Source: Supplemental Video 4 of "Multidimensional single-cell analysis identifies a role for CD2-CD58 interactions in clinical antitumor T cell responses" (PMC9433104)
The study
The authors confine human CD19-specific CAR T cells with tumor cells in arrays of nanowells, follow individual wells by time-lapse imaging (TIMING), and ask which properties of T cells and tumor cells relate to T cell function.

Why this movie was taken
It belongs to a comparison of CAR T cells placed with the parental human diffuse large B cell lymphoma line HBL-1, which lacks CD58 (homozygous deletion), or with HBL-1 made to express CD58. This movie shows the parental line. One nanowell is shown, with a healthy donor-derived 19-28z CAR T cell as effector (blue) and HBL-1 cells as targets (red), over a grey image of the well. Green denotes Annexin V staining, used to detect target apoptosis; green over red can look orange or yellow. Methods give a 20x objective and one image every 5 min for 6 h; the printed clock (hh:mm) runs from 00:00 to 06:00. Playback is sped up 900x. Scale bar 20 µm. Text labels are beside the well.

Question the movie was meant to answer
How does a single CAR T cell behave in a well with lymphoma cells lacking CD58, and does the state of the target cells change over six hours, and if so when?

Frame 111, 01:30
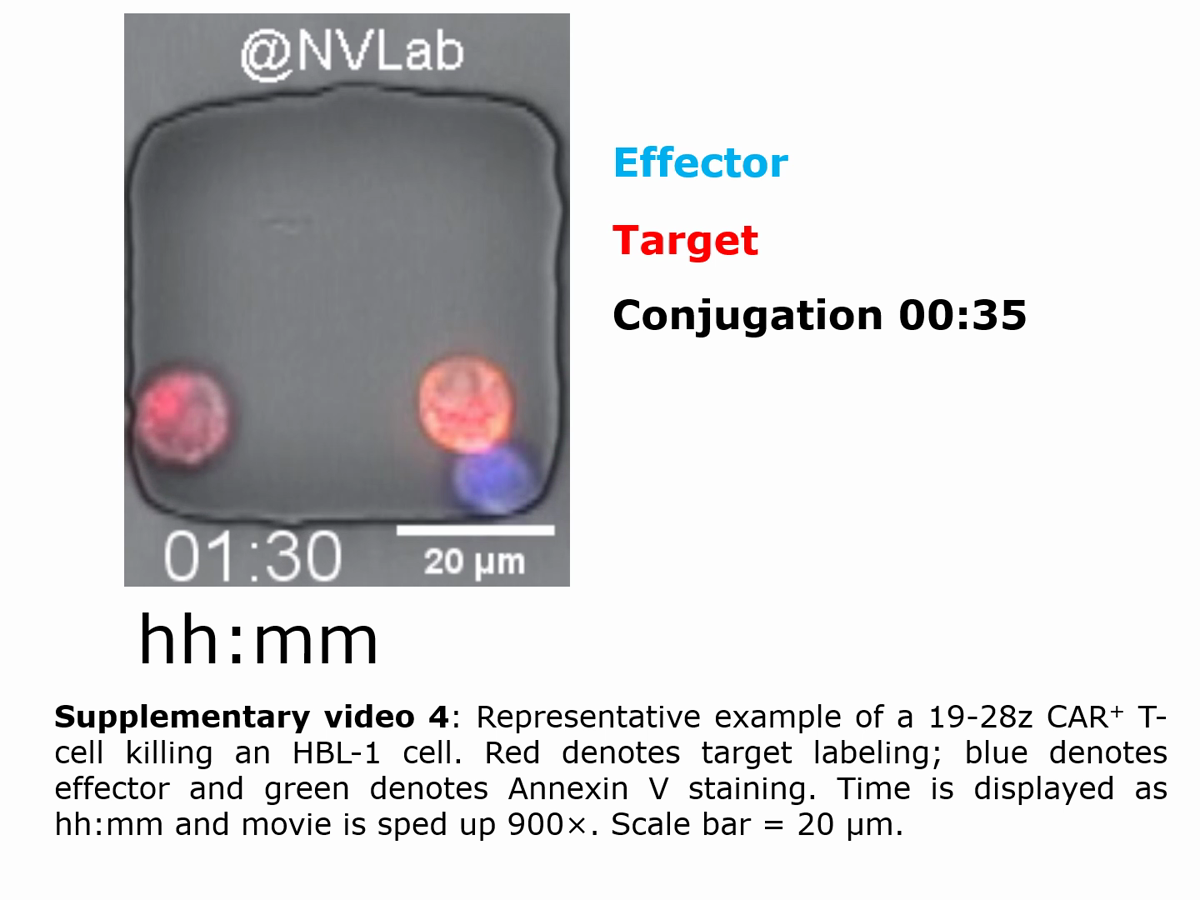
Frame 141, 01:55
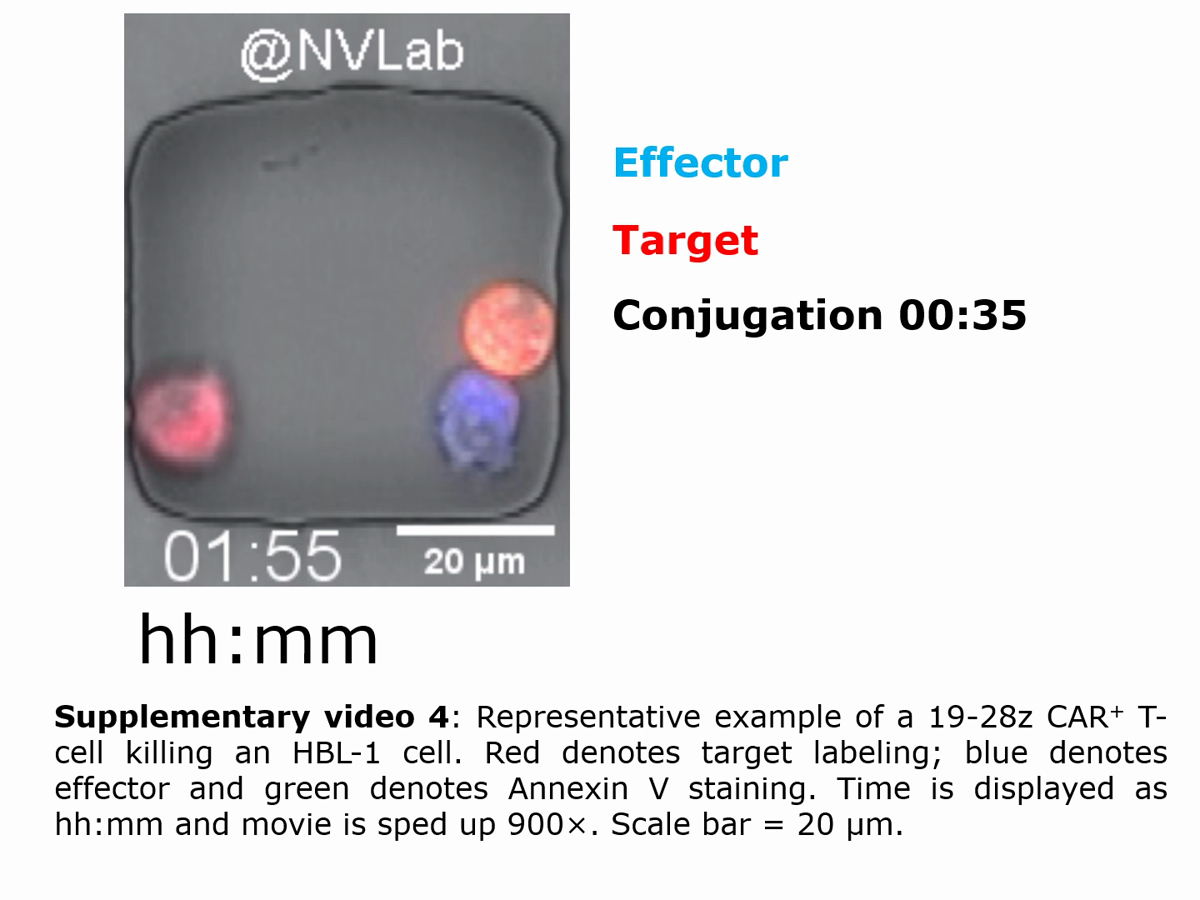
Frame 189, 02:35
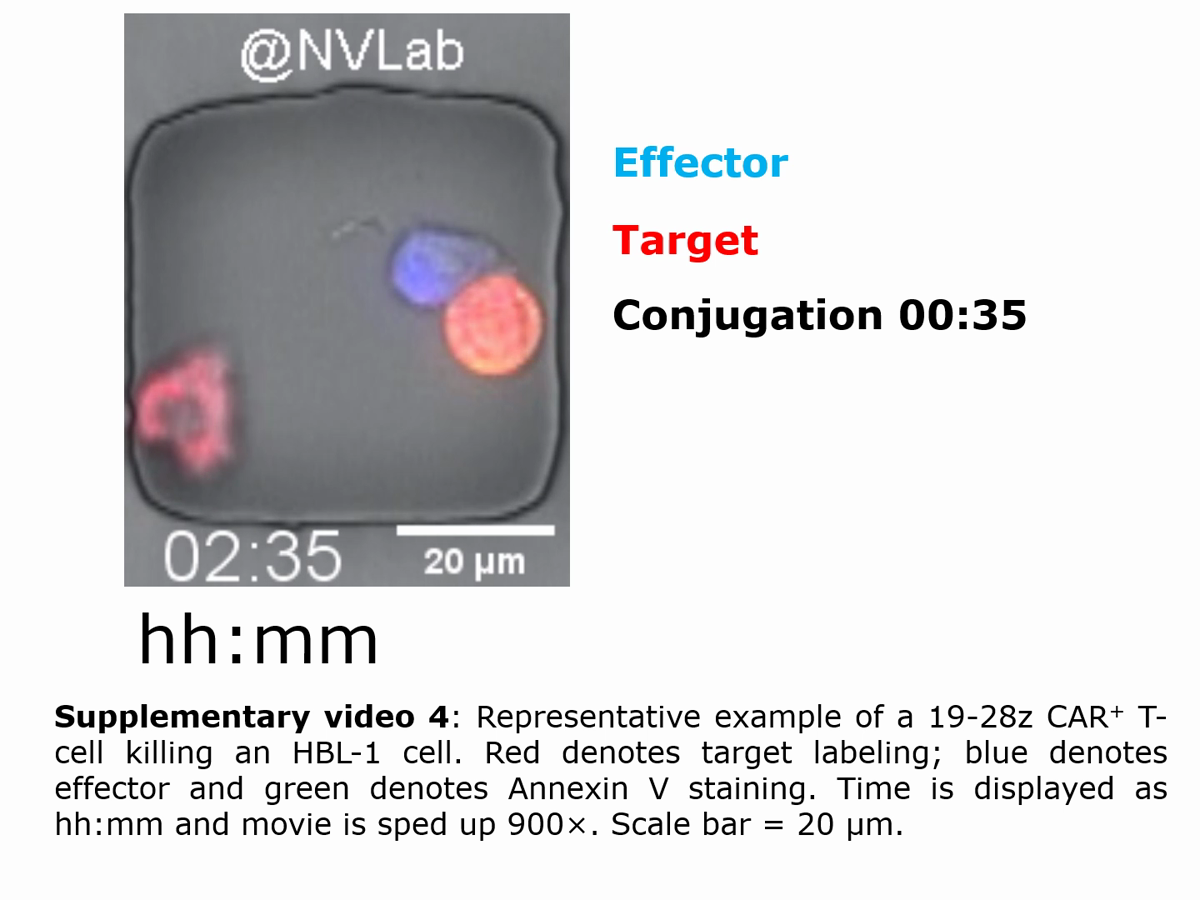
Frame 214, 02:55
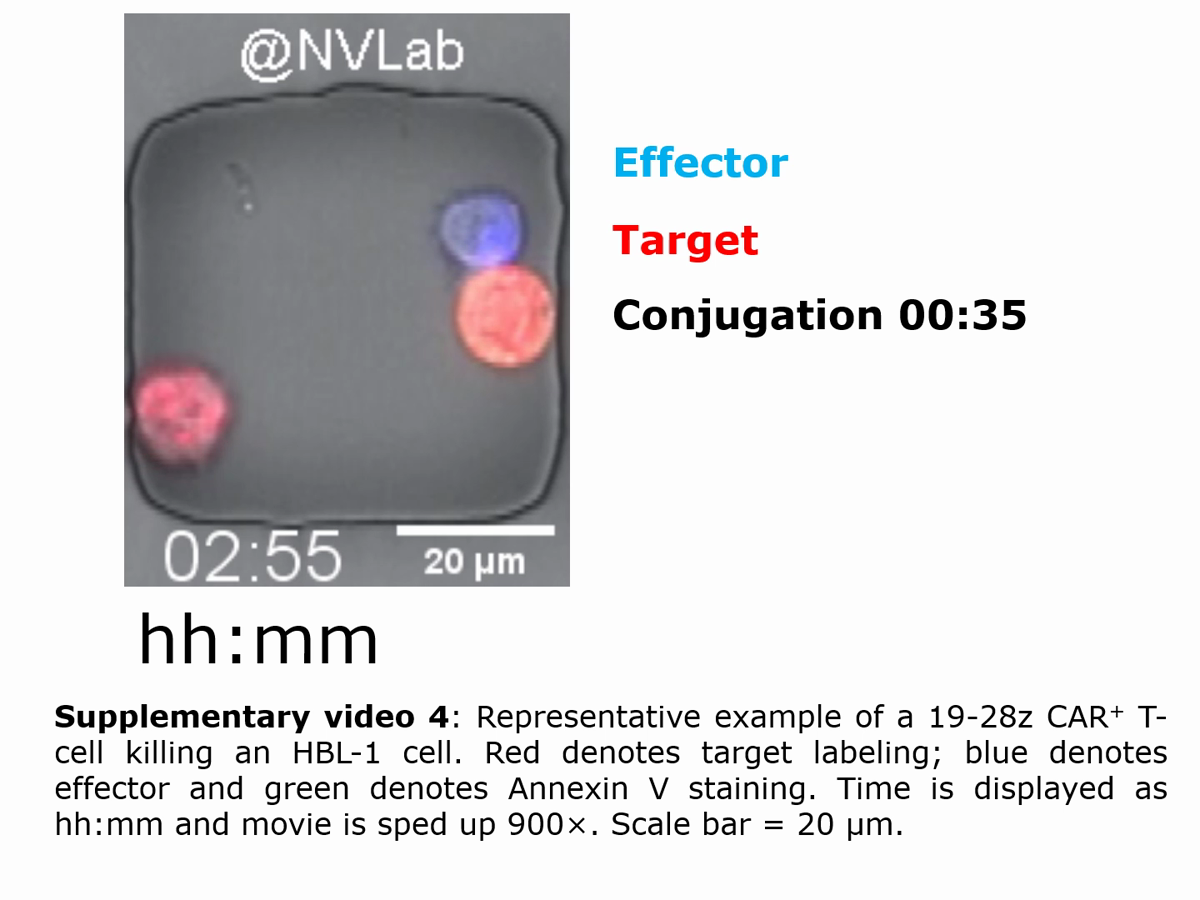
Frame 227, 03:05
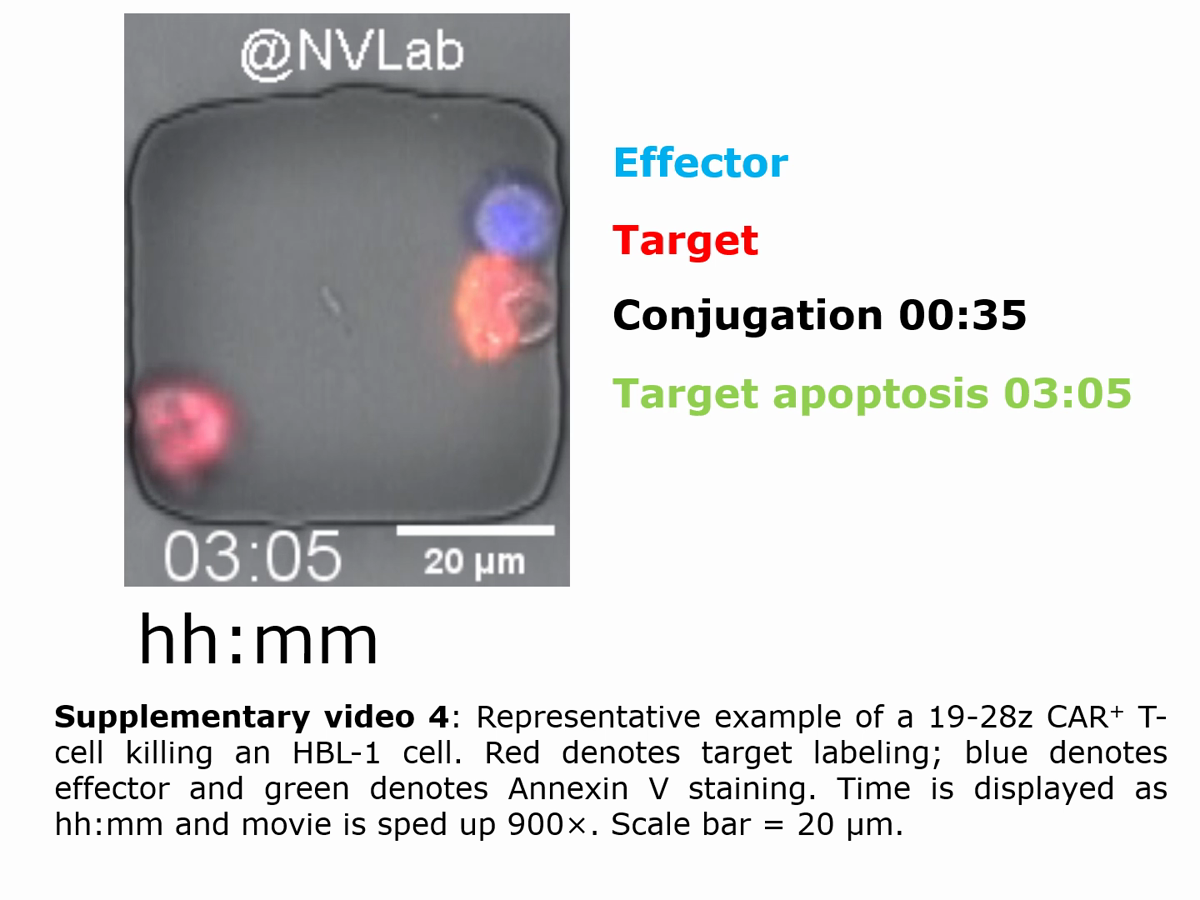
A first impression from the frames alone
Two-step Annexin V signal: a dim, stable rim for about 95 min on a smooth round cell, then collapse and a second climb. Seen: a faint rim at 01:25 is clear by 01:30. It persists without obvious brightening while the cell stays round and about 12 µm wide to 03:00. After the collapse at 03:05, Annexin V spreads over the whole body and climbs for about 30 min. Known: perforin damage can expose phosphatidylserine without loss of viability, membrane repair can reseal pores, and caspases can scramble lipid later. Inference: the first step may be a sublethal or repaired hit and the second commitment or rupture, so the target may sit in a wounded but resisting state for over an hour. Lipid scrambling without pore damage, or phosphatidylserine-positive vesicles transferred from the T cell, could also give a rim.

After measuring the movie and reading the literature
Dying lymphoma cell stains in two steps
In one filmed well, a lymphoma cell held by a CAR T cell showed a dim, steady death stain for about 95 minutes while still round, then abruptly deformed and stained strongly throughout; this is most simply early apoptosis followed by membrane rupture, and the movie's printed "apoptosis" time marks only the second step.

A CAR T cell seizes one of two HBL-1 lymphoma cells at 00:35, and the movie prints target apoptosis at 03:05. In this one cell Annexin V arrives much earlier, in two steps.

The limits come first. The movie has no viability dye, caspase or calcium reporter, so mechanism cannot be tested. Only a colour composite exists; green minus blue isolates Annexin V but red leaks into it negatively. Correcting for this weakens the "rim": edge exceeds interior at 14 of 16 points, one a tie, by only about 13%. The first step is about 10% of final by one measure and 40-45% by another.

The kinetics survive. Nothing exceeds threshold from 00:35 to 01:20; stain is marginal at 01:25 and clear at 01:30. From 01:50 to 03:00 it does not rise (+1.7 +/- 1.9 per hour, p=0.37; -2.2 +/- 1.1 by a second measure). A similar measure finds a strong climb in Video 5's first target (+23.2 +/- 1.1 per hour), so a climb would have been detected. At 03:05 the cell deforms with a bulge, and stain reaches 85% of final by 03:30, now strongest in the interior. The neighbour never stains, and red leak can only hide stain, not create it.

The simplest reading is early apoptosis, with lipid exposed on a still-intact membrane, then rupture. Both stages are inferred. Annexin V preceding membrane failure and secondary necrosis after killer T cell contact (the nearest paper) are known. A repaired first hit is possible, since perforin alone gives dim Annexin V with dye excluded, but no recovery is seen. The plateau is absent in 0 of 3 comparison targets sense: none of the three targets in Videos 1 and 5 shows it. No claim about CD58 can rest on one cell.

The practical point is annotation. The supplement defines tDeath by Annexin V positivity. In Video 5 the labels fall at first clear stain, 55 and 45 min after conjugation. Here the label is 150 min after conjugation, but first stain is at 50-55 min. In this representative pair, first stain therefore shows no clear delay without CD58. Display scaling differs, so this is indicative. Figure 3D shows the same well already orange-red at 02:00 and 03:00, without comment. It does not overturn Figure 3E's population data; whether dim cells were timed late there is untested and needs raw single-channel traces.

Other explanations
1. Sublethal or repaired hit, then a second lethal hit (first reader's idea), about 12%. For: perforin alone gives dim Annexin V with dye excluded; the T cell stays on the target, so later hits are possible. Against: no recovery of stain or motility seen; B-cell killing by CTL is described as near-deterministic. Calcium, pores and repair untested.
2. Perforin lipid flip-flop as step one in a cell already committed by one hit, about 13%. Gives the same pixels as the best explanation; differs only in how lipid was exposed.
3. T-cell vesicles or membrane on the target, about 3%. For: uneven moving patch. Against: stain surrounds the cell; no blue transfer seen.
4. Bleed-through, defocus or display artefact as the whole of step one, about 2%. Red leak is negative in G-B, so it hides stain and cannot create it; focused frames show it sharply. It does exaggerate the rim.

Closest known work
Nearest: PMC9043813 (opened): human CTL on NALM6 with a caspase FRET reporter, apoptosis then secondary necrosis in single cells. Same two-stage logic; different reporter, no CAR, no Annexin V.
PMC5261025 (opened): live Annexin V precedes viability dye; drug-treated fibroblasts.
PMC3171411 (opened): perforin flips phosphatidylserine, dim Annexin V with dye excluded, also after CTL contact; single cells not followed to rupture in the passages read.
PMC8410835 (opened): reversible sublethal CTL hits, read by calcium and nuclear reporters.
PMC10563152 (opened): TIMING nanowells, Annexin V inconsistent and late in melanoma; here the stain is early and the label late.
Not opened: PMC9288431 (ESCRT commentary, search hit only).
LEFT AS NEW: a single-cell Annexin V plateau of about 95 min in a CAR T-held HBL-1 cell, and the label falling at its end (n=1).

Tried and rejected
Rim-only staining, as I first wrote it, is withdrawn: much of the rim contrast comes from red leak. The 10%-of-final figure is kept only as one measure. Some radial profiles in a check (01:30, 02:00, 02:05) used wrong centres and are not used; a check redoes the rim and core at those times. First automatic mask unreliable before 01:30. Swelling before rupture dropped: within fit error. Absolute brightness comparison of Videos 4 and 5 rejected: display scaling differs, so the shared-threshold onset comparison is only indicative (Video 5 first onset 01:40 at thresholds 6-10, 01:50 at 14, noise at 4). Scale bar could not be measured automatically.

